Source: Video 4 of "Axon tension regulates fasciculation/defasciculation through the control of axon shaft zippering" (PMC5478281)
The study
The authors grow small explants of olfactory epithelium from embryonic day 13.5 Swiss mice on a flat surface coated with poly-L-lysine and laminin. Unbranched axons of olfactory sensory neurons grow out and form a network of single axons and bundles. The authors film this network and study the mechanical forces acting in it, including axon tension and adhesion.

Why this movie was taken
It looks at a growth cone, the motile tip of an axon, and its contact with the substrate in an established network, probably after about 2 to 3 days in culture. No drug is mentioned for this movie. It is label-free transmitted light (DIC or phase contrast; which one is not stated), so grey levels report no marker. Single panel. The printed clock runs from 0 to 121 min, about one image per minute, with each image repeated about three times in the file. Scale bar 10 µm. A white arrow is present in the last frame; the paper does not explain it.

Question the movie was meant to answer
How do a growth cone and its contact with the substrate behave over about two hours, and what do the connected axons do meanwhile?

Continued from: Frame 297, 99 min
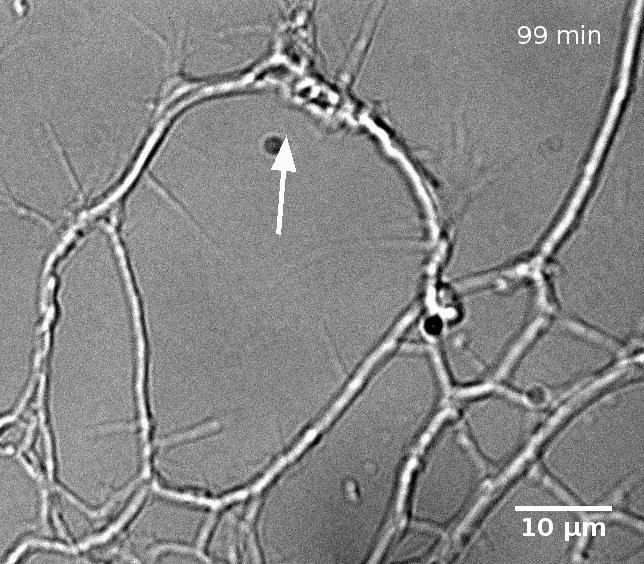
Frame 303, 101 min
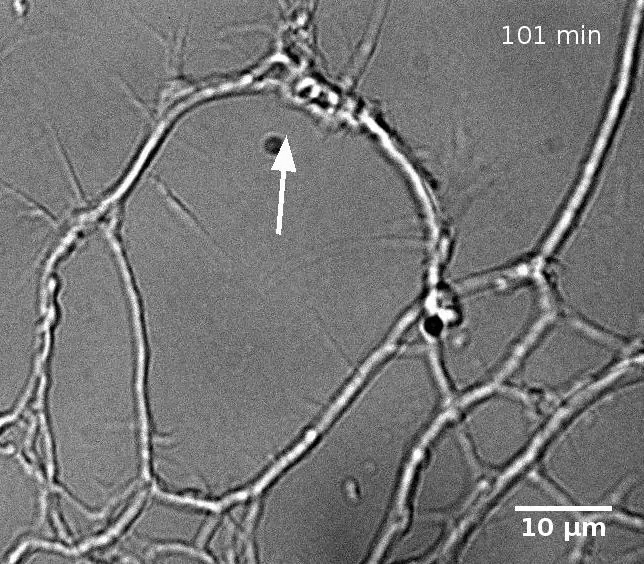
The bundle below the swelling has partly relaxed. The kink where the upper bridge joins it is shallower than at 99 min but not gone, and the junction with the shaft from the swelling has moved a little under 1 µm farther away, close to the lower bridge's attachment. This continues the slow zippering, probably helped by a weaker pull from the facing bundle. The upper bridge has become irregular where it passes the round substrate particle, with ruffled strands now lying over it; these may be short filopodia or strands coming loose and re-forming contacts with the facing bundle.

The blunt process above the loop's lower-left corner was longer at 100 min, when the image was out of focus, and then withdrew, leaving a stub of about 2 µm. It was therefore a brief protrusion rather than a stable branch.

The growth cone's static fan and the shaft beside it have hardly moved, so these nearby changes do not disturb what remains attached there.

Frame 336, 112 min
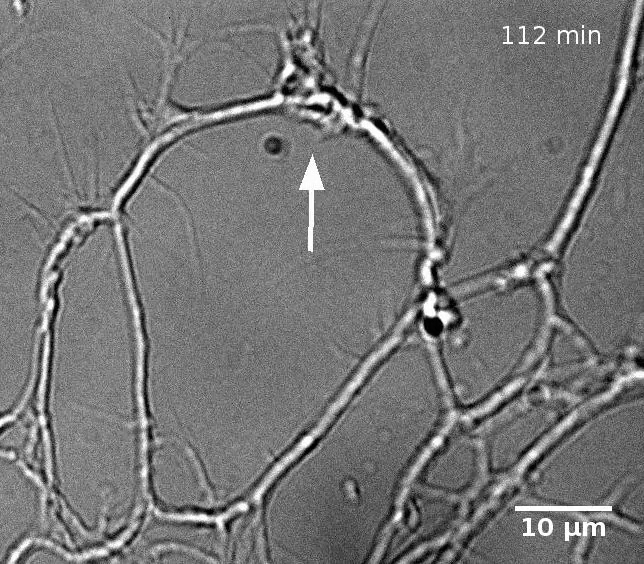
The axons around the large loop have shortened their path by giving way at the upper node. The upper-left shaft once peaked sharply toward the strands leaving the network. It has straightened, and its junction has shifted about 3–4 µm inward, gradually and mostly after 104 min. Shaft tension has probably overcome that outward pull, with strands re-zippering along a shorter route; the arrow moves with the node but proves no particular contact.

Beside the growth cone's old corner, the shaft has moved inward by only about a quarter of a micrometre. The faint fan outside it has kept the same lines, and the thin spikes on the inner flank change little too, so this site looks passive: attached remnants beside a shaft, rather than a growth cone actively pulling.

Below the swelling, the upper bridge's attachment has slid about 3 µm along its bundle, which now bows toward the facing bundle. To its right, the side link lost its clear far attachment by about 106 min and now ends in fine strands, suggesting partial detachment and re-contact. A new fine process has grown from the left arm across the loop's lower-left corner, reaching the lower edge by 108–110 min.

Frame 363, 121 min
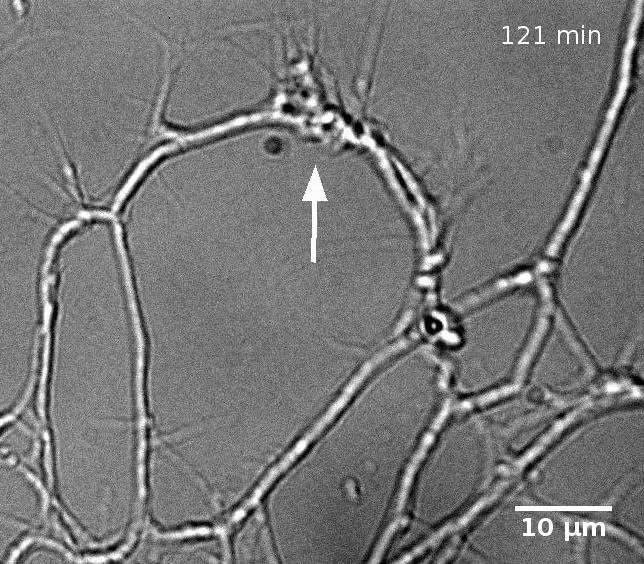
The shaft beside the growth cone's old site is now being drawn away from what the growth cone left behind. From about 117 min two strands opened a narrow gap in the upper arm, and both moved inward: midway along it the inner strand by about 2.4 µm and the outer by about 1.6 µm since 112 min, less toward the swelling. The arm is straighter as a result, and the corner has not returned. Tension is probably straightening it, with strands at different tension partly unzippering. The faint fan stayed exactly where it was, so it neither followed the shaft nor held it.

The upper node yields in the same direction, moving nearly 2 µm inward, mostly after 116 min, so the two movements probably belong to one shortening of the loop's upper side.

Below the swelling, load has been redistributed. The short shaft was straight until 116 min and is now wavy, so probably slack, while the bundle it meets has sharpened into straight segments around a kink. The lower cross-bridge had lost its clear span by about 115 min, the upper one thinned, and the right side link again runs straight to the facing bundle, supporting re-contact. The swelling has rounded up, consistent with a motile cell.

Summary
Olfactory sensory axons here form a network in which axon-axon adhesion, axon tension and substrate grip probably balance. The growth cone beside the large loop kept a lively fan of filopodia on the laminin for about an hour, holding its corner to within about a micrometre until about 64 min. Between about 64 and 80 min the fan faded and its turnover slowed. From about 88 min the remaining faint lines did not change at all, although filopodia elsewhere still moved. Meanwhile the shaft sank inward by about 2.4 µm (62 to 89 min), recovered 0.8 µm by 98 min, and moved inward again after 116 min.

The connected axons zippered (a fork advanced 3–4 µm by 32 min; a process from the upper node bridged to the growth cone's arm at 60 min and merged with it by 68 min), partly unzippered, and exchanged bridges, some lasting a minute and one, below the swelling, most of the movie.

The loop yielded most at the upper node. Its edge moved inward by roughly 8 µm in total: about 2 µm between 30 and 62 min and about 5 µm after 85 min. This fits tension shortening the path as substrate grip or outward pull weakened.

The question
The movie answers partly. The growth cone gripped for about an hour while replacing filopodia within minutes (0, 30, 62 min), then lost active protrusion and let the shaft retreat (70, 85 min), leaving a static fan on the substrate (98, 121 min). This resembles retraction-fibre retreat in other growth cones (PMC3705140), though a stalled growth cone is not excluded. Connected axons slid, zippered and straightened throughout.

One caution affects this answer. The arrow follows the upper node, which also bore long filopodia at 0 min. If that node contains the growth cone the authors meant, its contact gave way more completely: it compacted and was drawn inward (62, 85, 121 min). Both sites lost hold. Force was not measured, and neither growth cone's own axon can be traced, so cause remains inferred.

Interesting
1. Two neighbouring anchors gave way differently: one fan froze in place while its shaft left, whereas the upper node compacted and was dragged inward. Adhesion strength or local load may differ. The movements and the loss of turnover are clear, the cause is not. Traction force microscopy with labelled paxillin and actin, and laser cutting of single shafts, could show whether the frozen fan still carries load.

2. Axon shafts, though described as unbranched, extended filopodia far from any evident tip. One crossed about 20 µm at 3 min and let go within a minute; others became bridges that tightened, kinked bundles or zippered (60–68, 81–85 min). They may recruit new zippering partners. I am fairly confident of the protrusions, less so of that role; some may be tips of hidden axons. Sparse membrane labelling with an actin reporter would show their origin, and low-dose cytochalasin would test need.

3. Fine links alternated between wavy and straight within minutes, as at 61–62 min. Tension may be regulated locally, or slack may be taken up by zippering. I am moderately confident of the slackening. Blebbistatin, with junction tracking, could distinguish them.

